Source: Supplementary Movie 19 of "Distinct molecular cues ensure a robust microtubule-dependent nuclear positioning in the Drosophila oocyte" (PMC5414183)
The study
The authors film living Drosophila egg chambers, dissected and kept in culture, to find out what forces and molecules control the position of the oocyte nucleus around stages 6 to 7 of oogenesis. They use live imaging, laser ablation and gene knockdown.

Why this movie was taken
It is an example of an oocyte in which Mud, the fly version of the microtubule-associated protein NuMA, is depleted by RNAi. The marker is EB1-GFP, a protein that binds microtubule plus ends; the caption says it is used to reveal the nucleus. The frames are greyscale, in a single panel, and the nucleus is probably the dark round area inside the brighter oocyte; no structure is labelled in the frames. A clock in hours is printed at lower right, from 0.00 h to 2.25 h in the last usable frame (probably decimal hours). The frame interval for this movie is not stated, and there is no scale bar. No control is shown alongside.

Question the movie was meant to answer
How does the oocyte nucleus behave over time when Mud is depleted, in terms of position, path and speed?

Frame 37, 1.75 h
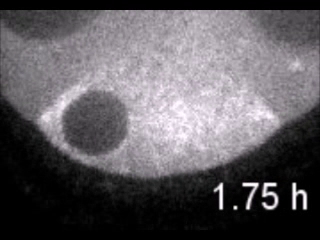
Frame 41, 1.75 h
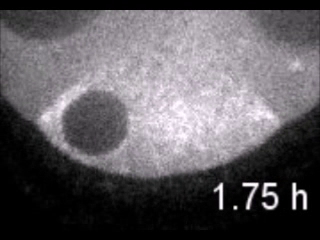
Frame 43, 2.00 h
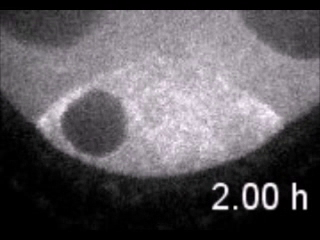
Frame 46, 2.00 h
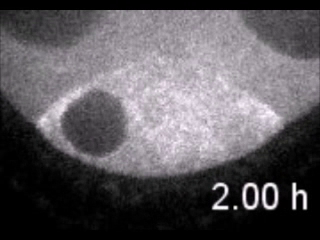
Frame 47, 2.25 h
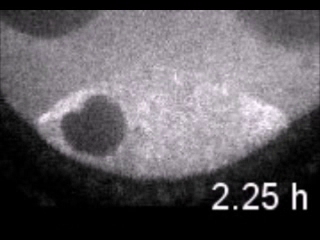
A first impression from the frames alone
The nucleus flattens, then develops a sharp anterior notch after it has stopped in the corner. Seen: the face beside the anterior margin is slightly straight at 1.75 h, straighter in an angular outline at 2.00 h, and cut by a sharp notch at 2.25 h. EB1-GFP signal fills the notch, and the nuclear centre hardly moves. At 0.00 h the dent was on the posterior side. Established: microtubules can push and indent this nucleus, and two oocytes of the study with Mud not depleted also dent anteriorly near the corner, so this is not evidently a Mud defect. Inference: load may build up after arrival, so a counter-push from microtubules in the corner could help stop or hold the nucleus. A changed optical section could have exposed an existing dent, and only one time point shows the notch.

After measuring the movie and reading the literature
Fly egg nucleus dents after reaching its corner
In one fly egg cell lacking the protein Mud, the nucleus gained a sharp dent on its front side after it had reached its corner; similar dents appear near the corner in the study's egg cells that have Mud, and in its first figure.

What cannot be tested comes first: no stack, envelope marker, microtubule-end track or local microtubule loss exists for this oocyte, so what makes the notch, and whether it holds the nucleus, stays open.

The oocyte nucleus migrates from the posterior to an anterior corner and remains there. In this one Mud-depleted oocyte the first reader saw its anterior face flatten and then notch after arrival. The file contains ten distinct images, one each quarter hour. The notch is real at one of them: at 2.25 h the corner-side face lies 29-30% of the radius inside a fitted circle, against 1-4% from 0.25 to 1.50 h, and bright cytoplasm fills it. The flattening at 1.75 and 2.00 h, 7-8%, is visible by eye but weak in measurement: the same sector gave 8-9% at 0.00 h, and another sector was equally inset at 2.00 h. A convex-hull measure gave 3.9 px for the notch but also 3.4 px at 1.25 h where none is seen. The nucleus had nearly stopped by 1.75 h. Its area falls at the end and nurse nuclei change size, so a changed section could contribute.

Three of five other movies, all with Mud present, show an anterior dent or fold near the corner by eye. In Movie 1 (s2), the only one measured, it grows from 1-4% to 29% and then 21%; in Movie 10 (s11) a fold becomes a heart-shaped notch; Movie 12 (s13) is less clean. Movie 11 shows folds only. The Asl-depleted nucleus has no clear notch by eye, though its measured depth depends on the threshold. In s2 and s11 the dent starts while the nucleus still moves, so the order 'stop, then notch' is not repeated. Nurse nuclei in s11 and s13 are dented by about an hour of culture, so an effect of culture is not excluded.

The paper pictures the event: Fig. 1b is a stage 7 nucleus with an anterior notch and Fig. 1d has anterior dents near the corner. Its text found no correlation between dents and displacement over 429 time points, and its review file counts 56 of 313 deformations above 10% of the radius. Fig. 7, the Mud-RNAi figure, plots paths only.

Microtubules are a plausible cause, since other dents relax after colcemid or ablation, but this was not tested at the corner. After anterior ablation 5 of 12 nuclei moved anteriorly, 3 posteriorly and 4 not at all, which does not decide the matter. I judge the notch probably real, not specific to Mud loss, and already pictured in the source paper.

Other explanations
1) Optical section: an existing dent enters the plane at 2.25 h; about 25% as sole cause. For: one time point, area loss, changing nurse nuclei, no stack. Against: a fold deepens over several time points in s11 and a dent in s2; but s11 also shows a fold before a notch in outline, which would suit this rival for onset time.
2) Culture wrinkling; about 20%, may add to the others. For: nurse nuclei in s11 are dented by about 1.25 h and in s13 by about 0.9 h, no later than the notch here, and crumple later; also s12. Against: those early nurse dents are local, and the nurse nuclei here look smooth, but are only partly in view.
3) Contact with the anterior membrane or a body in the corner; about 20%, overlaps the best explanation. No membrane marker, so not testable.
4) Mud-specific defect: below 5%, as similar dents occur with Mud in 3 of 5 movies; a change in frequency or depth with Mud loss cannot be tested with one oocyte.
5) Repeated frames or compression as cause: rejected; the notch keeps its depth at both blurs.

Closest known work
PMC5414183 (source, opened): nearest; same nucleus, anterior dents pictured with Mud present and indentations measured in 50 migrations. Left as new: only the order in time, notch after the stop, in one Mud-depleted oocyte, which the other movies do not repeat. PMC10814754 (2024 review, passages opened): nucleus pushed by microtubules then anchored; no notch found in the passages returned. Zhao et al. 2012 (not opened; known through the source): microtubules push and indent the nucleus. Loh et al. 2023 on Kinesin-1 (not found by search; not opened).

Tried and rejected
A threshold segmentation with poor seeds and a smooth contour that rounded the notch off were dropped. The s16 radial measure returned insets up to 33% because vesicles and dark background adjoin the nucleus; the threshold measure that replaced it depends on the threshold: from 140 to 200 min hull depth is 1.4-2.0 px at 0.5, 2.0-4.5 px at 0.4 and 2.0-6.4 px at 0.3, without its direction, so the absence of a notch in s16 rests mainly on the eye. s11 and s13 were not measured. Searches gave no separate report of such a notch.

